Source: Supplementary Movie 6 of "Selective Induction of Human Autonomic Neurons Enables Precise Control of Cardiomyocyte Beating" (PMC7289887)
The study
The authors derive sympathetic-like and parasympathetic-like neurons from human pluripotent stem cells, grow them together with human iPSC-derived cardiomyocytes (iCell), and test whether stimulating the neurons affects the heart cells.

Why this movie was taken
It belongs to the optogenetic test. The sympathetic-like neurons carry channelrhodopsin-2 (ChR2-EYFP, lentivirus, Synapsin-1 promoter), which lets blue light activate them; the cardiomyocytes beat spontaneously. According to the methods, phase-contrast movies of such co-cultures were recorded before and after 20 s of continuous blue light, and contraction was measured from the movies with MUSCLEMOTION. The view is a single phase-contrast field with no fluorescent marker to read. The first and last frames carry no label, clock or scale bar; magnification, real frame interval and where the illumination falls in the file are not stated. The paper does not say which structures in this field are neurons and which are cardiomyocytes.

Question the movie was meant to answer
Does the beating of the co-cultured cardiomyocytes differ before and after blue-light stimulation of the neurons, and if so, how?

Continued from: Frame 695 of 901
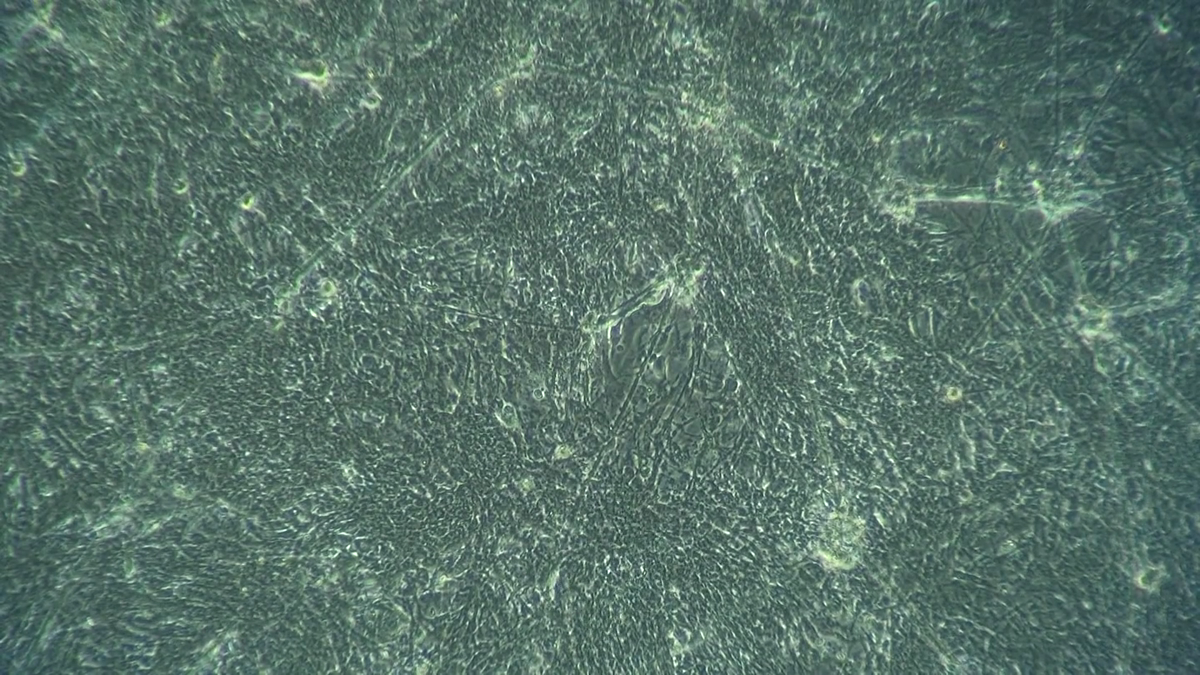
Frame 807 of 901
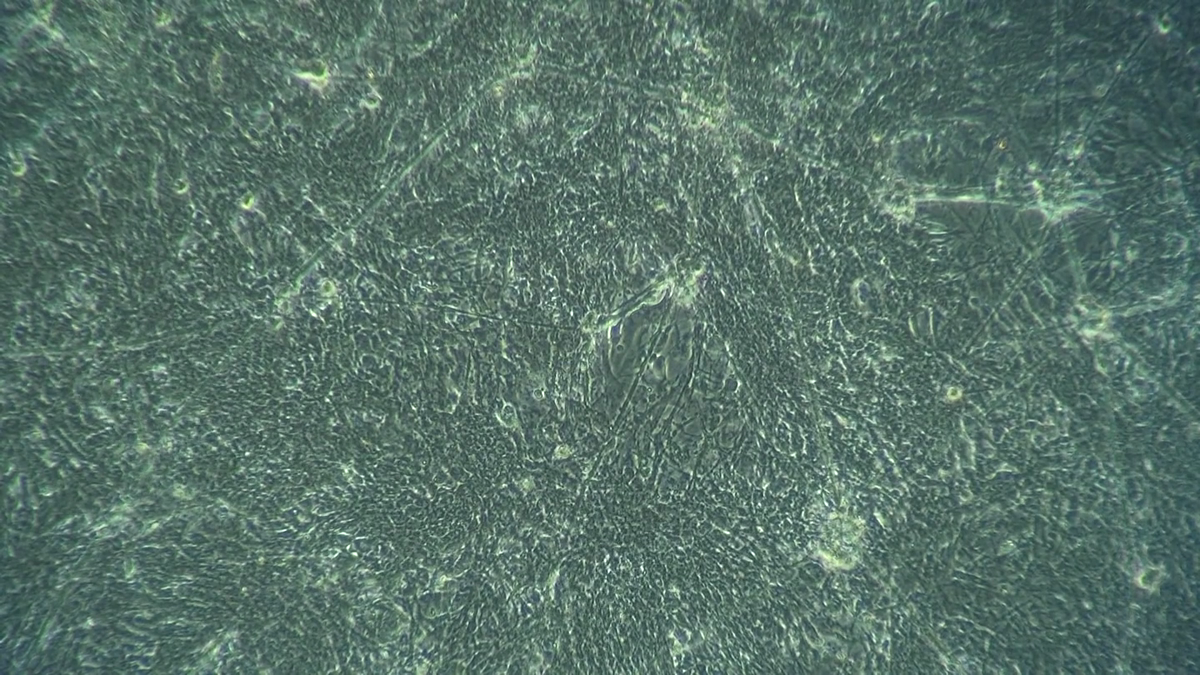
The heart cells recover toward their original rhythm. The beat at frame 695 relaxes fully, two more peak near 733 and 771, and a third is at its peak in frame 807. Their intervals shorten from 39 to 37 to 35 frames, approaching the baseline of 34. The round body and the rounded cells near the central clump return to rest after each beat, as do the cells around the left-hand clump and its strand.

The return is smooth, with no skipped or extra beats, so a single pacemaker is regaining its usual pace. Movement per beat equals baseline, so contraction strength shows no late gain or loss.

Roughly 7 to 15 s have passed since switch-off. In other hearts cAMP and PKA effects can last this long, and they should speed and strengthen beating. Neither is visible, so if the neurons released noradrenaline, its effect on this muscle was confined to the light or was masked by the slowing that followed.

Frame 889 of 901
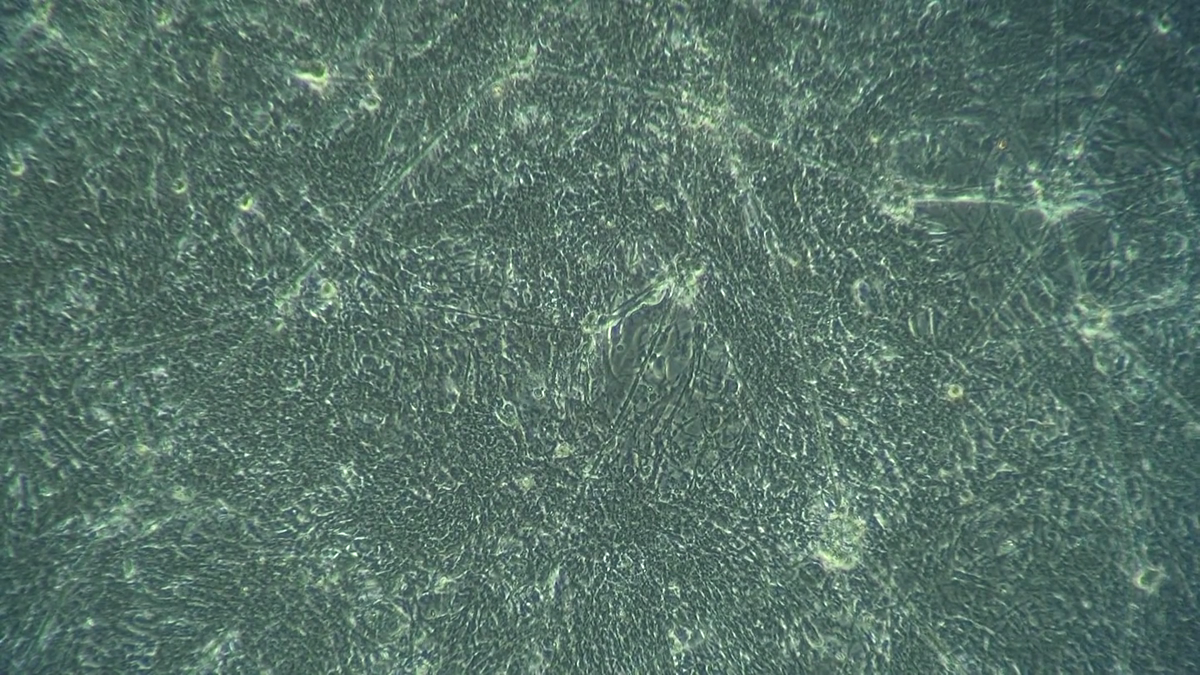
The heart cells have regained their original rhythm. The beat peaking at frame 807 relaxes, and two more follow at 841 and 873, at intervals of 34 frames, the same as before the light. The sheet is at rest in frame 889. Each contraction is as large and as long as at baseline, so the light has left no lasting change in rate, strength or relaxation, and no late contracture develops.

The round body and the rounded cell near the central clump sit slightly off their early positions at 889, but the rest of the field has drifted by a similar small amount, so this is not another tug.

Baseline, light and recovery each last about 300 frames, and the muscle shows three clear states: steady, fast, then slow and recovering. The effect is reversible and tightly tied to the light. That makes a light-driven cause very likely, while leaving open whether it passes through neuronal noradrenaline; a culture without channelrhodopsin and a β-blocker would separate these.

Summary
The culture is designed as a minimal sympathetic circuit on heart muscle. Blue light should open channelrhodopsin-2, depolarise the neurons and release noradrenaline; β-adrenergic receptors, cAMP and PKA would then speed or strengthen the cardiomyocytes' calcium-driven beats. The movie reports only the last step, contraction.

The heart-cell layer beats as one throughout, with small twitches that move it typically under a thousandth of the field's width. Baseline runs through frame 291, light from 292 to 583, and recovery from 584 to 901. Nine regular beats precede the light, thirteen occur in it and eight follow it. If the light lasted the full 20 s unedited, playback is about 15 frames per second and the resting interval is about 2.3 s; at 30 frames per second it would be 1.1 s.

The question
Beating does change, in rate but not visibly in strength. The baseline interval is 33.8 frames, with a spread under one frame. The first beat under light starts about six frames after switch-on, and intervals fall to about 21 frames (1.6 times the resting rate), then lengthen to about 24 (1.4 times) by the end. After switch-off the first interval is 44 to 45 frames, slower than baseline; it recovers through 40, 39, 37 and 35 to 34 by frame 873. So compared strictly before and after, beating is at first slower and then unchanged; the acceleration belongs to the light itself. Movement per beat stays within about 5% of baseline, and twitches are about 7% briefer during the light.

The light very probably causes the change. That it acts through sympathetic neurons is the intended reading but is not shown here. In innervated engineered human heart muscle, light on opsin-bearing neurons raised the rate by about 24%, and by 1% in muscle without neurons (PMC13538559), so the route is plausible. This movie needs the same control, plus a β-blocker.

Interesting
First, the acceleration starts within one beat of the light and ends within one beat of darkness, then overshoots into slowness (frames 298 and 584–615). I am confident of the timing. It suggests, with moderate confidence, a fast depolarising drive followed by overdrive suppression, and not slow cAMP signalling alone. Channelrhodopsin in cells coupled to the muscle could provide it: opsin-bearing non-muscle cells can pace stem-cell-derived heart cells (PMC8249938). Warming is another candidate, since these cells beat faster when warmer (PMC10098744). Propranolol, tetrodotoxin and cultures without channelrhodopsin would tell these apart; voltage imaging would show whether pacemaker cells depolarise at once.

Second, rate rises without strength. β-adrenergic drive usually raises both, but immature heart cells in monolayers often contract less at higher rates (PMC7511828), which could hide a gain, and the light veil may slightly blunt the measured movement. Confidence is moderate. Pacing control cultures at the same rate and comparing twitch size would test it.

Third, the smooth, elongated cells beneath the central clump are stretched by roughly 1% in each beat while neighbouring patches draw together. They are probably passive or weakly contracting, perhaps stromal or glial cells, and may act as the spring that re-extends the muscle. The stretch is clear; their identity is a guess. Staining for troponin, vimentin and S100 would test it.

